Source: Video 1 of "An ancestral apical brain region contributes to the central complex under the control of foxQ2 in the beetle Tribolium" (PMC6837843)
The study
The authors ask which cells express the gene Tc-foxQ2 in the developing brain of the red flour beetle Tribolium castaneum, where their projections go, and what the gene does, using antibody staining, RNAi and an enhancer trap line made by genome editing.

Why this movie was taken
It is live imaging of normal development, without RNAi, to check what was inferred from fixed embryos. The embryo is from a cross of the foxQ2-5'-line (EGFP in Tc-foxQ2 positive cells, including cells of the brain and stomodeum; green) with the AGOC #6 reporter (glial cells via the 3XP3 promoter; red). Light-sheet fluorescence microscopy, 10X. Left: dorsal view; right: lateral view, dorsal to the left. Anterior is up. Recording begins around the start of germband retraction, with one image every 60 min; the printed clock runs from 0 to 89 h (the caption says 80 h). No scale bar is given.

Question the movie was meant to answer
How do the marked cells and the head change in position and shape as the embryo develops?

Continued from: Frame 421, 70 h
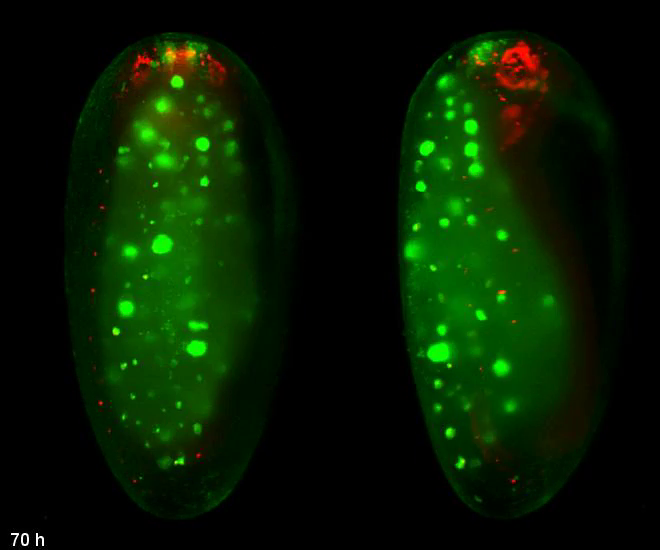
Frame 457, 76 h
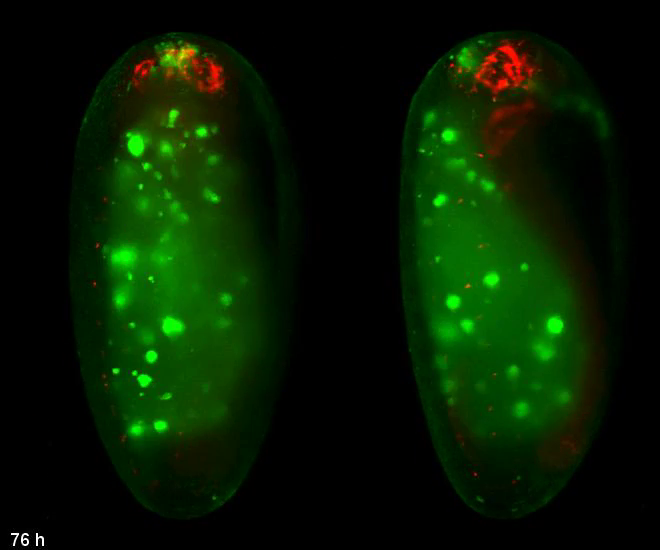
The head's ventral rotation has ended, and its brain lobes now differentiate while the trunk turns around them. In the lateral view, flank 3XP3 spots slide dorsally together and steadily, by about 15% of egg width, while the glial ring and rear foxQ2-positive group follow less far. From dorsal, one brain lobe turns more into view as its partner narrows, and large yolk bodies drift toward the opposite flank. This fits a slow roll about the long axis better than dorsal closure alone, which should draw both spot rows inward. The even spacing of the spots supports segmental peripheral glia.

Yolk bodies retreat from both ends and from the dorsal surface, and the fine midline EGFP dots fade to background by about 72–74 h. If those dots mark the dorsal organ, this is its expected end, since the contracted serosa sinks into the yolk and degenerates as closure finishes (PMC3828757). Closing epidermis and gut wall are probably sealing the yolk inside, though neither is labelled.

Within the brain, the glial ring opens into crossing strands, and the wedge behind it gains a hollow outline, perhaps as glia ensheathe neuropil.

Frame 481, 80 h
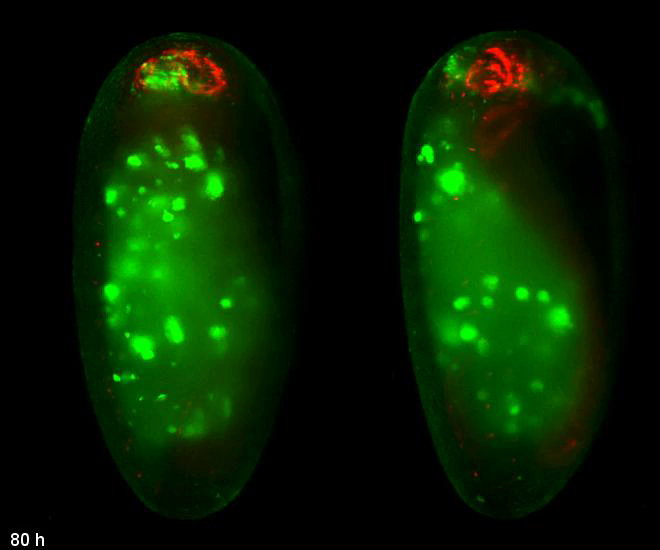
The brain is differentiating in place until about 79 h, then shifts abruptly with the yolk. At first one lobe's 3XP3-positive outline opens into a clearer ring around a dark core, as expected if glia are ensheathing neuropil. At 80 h the foxQ2-positive group in the dorsal view has moved back by about 3% of egg length and lies broadly within the other lobe, while glia arch across both lobes. The lateral view of the same hour shows almost no head shift. The two views probably caught different moments of a brief head twist, which fits muscle twitching; by published staging, twitches should have begun by now (PMC4117572).

The yolk's front EGFP bodies retreat gradually, then by several percent of egg length in total, and gather into larger masses, while mid-yolk bodies form a loose arc after 78 h. Gut wall squeezing the yolk or body-wall contractions are likely, though neither muscle nor gut is labelled. Fewer flank 3XP3 spots show by 80 h, probably because they moved or turned out of view. A 3XP3-positive curved strand stands out at the rear ventral end. It caps a fainter band running forward along the ventral side toward the brain, so it is probably the tip of the ventral nerve cord.

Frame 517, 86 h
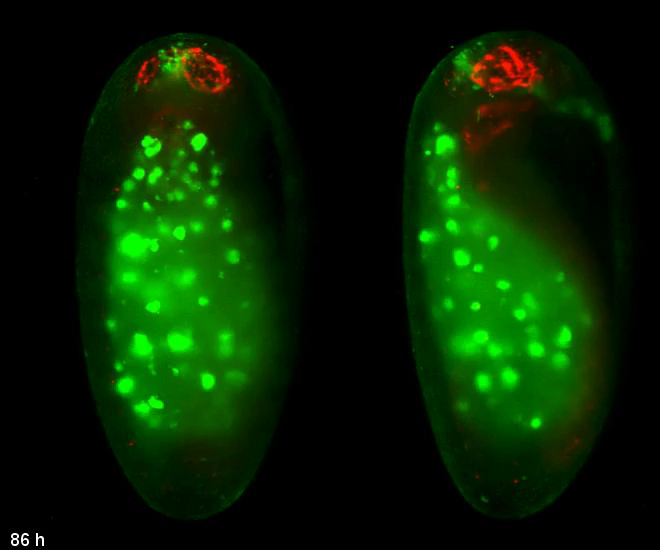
The head has returned from its 80 h shift and now holds a nearly steady layout, consistent with late brain differentiation punctuated by brief body movements. Within an hour, the foxQ2-positive cells are back between the two brain lobes, and they stay there through 86 h. The 80 h displacement was therefore transient, which favours a twitch or twist over lasting rearrangement. The 3XP3-positive glia of the fuller lobe keep their meshed outline, while the wedge behind the brain resolves into two bands by 85–86 h, either from a change in tilt or from glia outlining separate neuropil regions.

The front of the yolk, which had retreated, extends forward again as a tapered tongue along the dorsal side, perhaps shaped by the forming midgut. Its large EGFP masses at 82–83 h break up afterwards, and many bodies appear abruptly between 85 and 86 h. Mixing, or bodies moving into view, explains that speed better than new expression. A few rear bodies hardly move. The bright tip of the ventral nerve cord dims gradually after 83 h but stays in place, so a slight turn or change of depth fits better than its loss.

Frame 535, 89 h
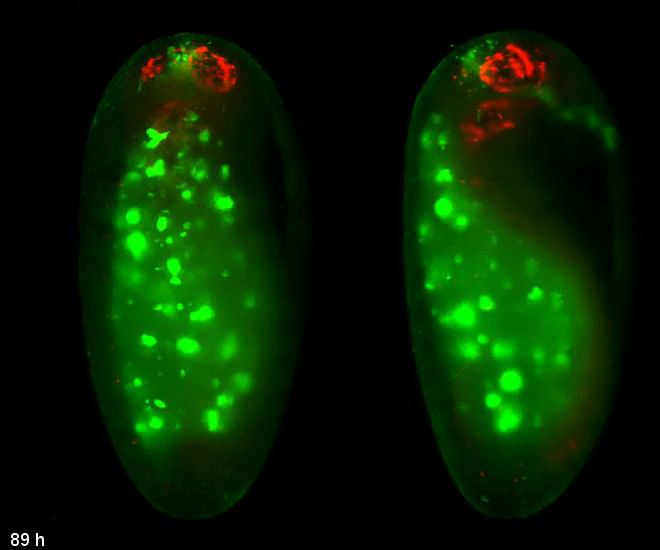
The brain and stomodeal tissue have settled into a late embryonic layout, so little tissue movement remains beyond slight shifts. The compact foxQ2-positive group stays between the two brain lobes, and the 3XP3-positive glia keep their meshed outline. A separate EGFP strand runs from beneath the brain toward the ventral side. Its place fits the stomodeum and mouth region carried there by the head's rotation, though persistent EGFP does not prove current foxQ2 activity. The two bands behind the brain now form a more closed outline, clearer from dorsal by 88 h, probably glia around the gnathal ganglia turning slightly into view.

The yolk holds its shape while its contents keep mixing. Several mid and rear EGFP bodies barely move. A bright flank body present at 87–88 h is gone by 89 h, and lobed bodies and small fragments collect near the dorsal midline. Local churning by the gut wall or twitches would fit, as would fusion or splitting of bodies; their identity remains unresolved.

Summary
A beetle embryo builds its head by bringing together paired foxQ2-positive domains, then rotating the whole head ventrally once its membranes have withdrawn. Diffuse anterior EGFP resolves into two pairs by 6 h. The rear, probably brain, pair converges mainly until about 20–24 h and then slowly. The front pair, probably labral or stomodeal, lengthens into columns reaching the anterior pole by 58 h. Meanwhile the germband's tail retracts along the back, from about 56% of egg length at 10–13 h to 84% by 36 h, and 3XP3-positive glia spread from compact clusters and form a crosswise bridge by 52 h. Between 60 and 63 h, fine dots that probably mark the serosa clear from the rear pole and gather into a dorsal plaque, while head and yolk lurch rearward and back. From about 63 to 70 h, the head tips ventrally: rear cells and glia advance while the front columns swing back along the ventral side. The rotation has ended by 76 h. A body roll and a brief twist at 80 h follow, the latter probably muscular. By 89 h glia form a mesh around one lobe and the yolk has narrowed at the front, consistent with dorsal closure. EGFP bodies in the yolk are probably yolk globules.

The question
The movie answers partly: clearly for regional movements, poorly for individual cells. The rear foxQ2-positive groups move toward the midline and forward (0, 18, 29 h), hold their level while losing EGFP signal (52, 58 h), then roll forward and ventrally with the glia (67 h) to a compact group between the brain lobes (89 h). The front groups change from broad patches to columns (29, 58 h), then swing ventrally (67 h) and end as a strand beneath the brain (89 h). Head tissue thus probably carries its cells. Hourly whole-embryo views cannot separate migration, new expression and EGFP persistence, or resolve axons. Retraction shows only as a shrinking dim wedge, and tissue identities rest on position.

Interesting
1. Head and front yolk are pushed rearward and recoil at 60–62 h as the presumed serosa leaves the poles, and the head starts to rotate within an hour or two. The intact membranes may hold the head back until rupture frees it. The order of events is clear, the cause untested. Minute-scale imaging with a serosa marker, and Tc-zen1 RNAi embryos, which lack a serosa and withdraw their membranes slowly (PMC4786423), would test whether rotation is delayed.

2. Small double-positive foci become rarer (about twenty per view early on, under ten by 58 h, none by 76 h) while larger EGFP bodies predominate. EGFP-bearing yolk globules occur in other Tribolium lines (PMC4117572), so fusion or turnover of globules is likely; blood cells or autofluorescence remain possible. The trend is fairly secure, the identity not. Reporter-free embryos, spectral imaging and membrane, nuclear or blood-cell markers would distinguish these.

3. Glia reorganise into a ring around a dark core by 67 h, and it travels through the head's rotation largely intact. Early ensheathing of neuropil might help hold brain tissue together. The pattern is clear, a mechanical role speculative. Imaging with an axon marker would test the first idea, and glial ablation before rotation the second.

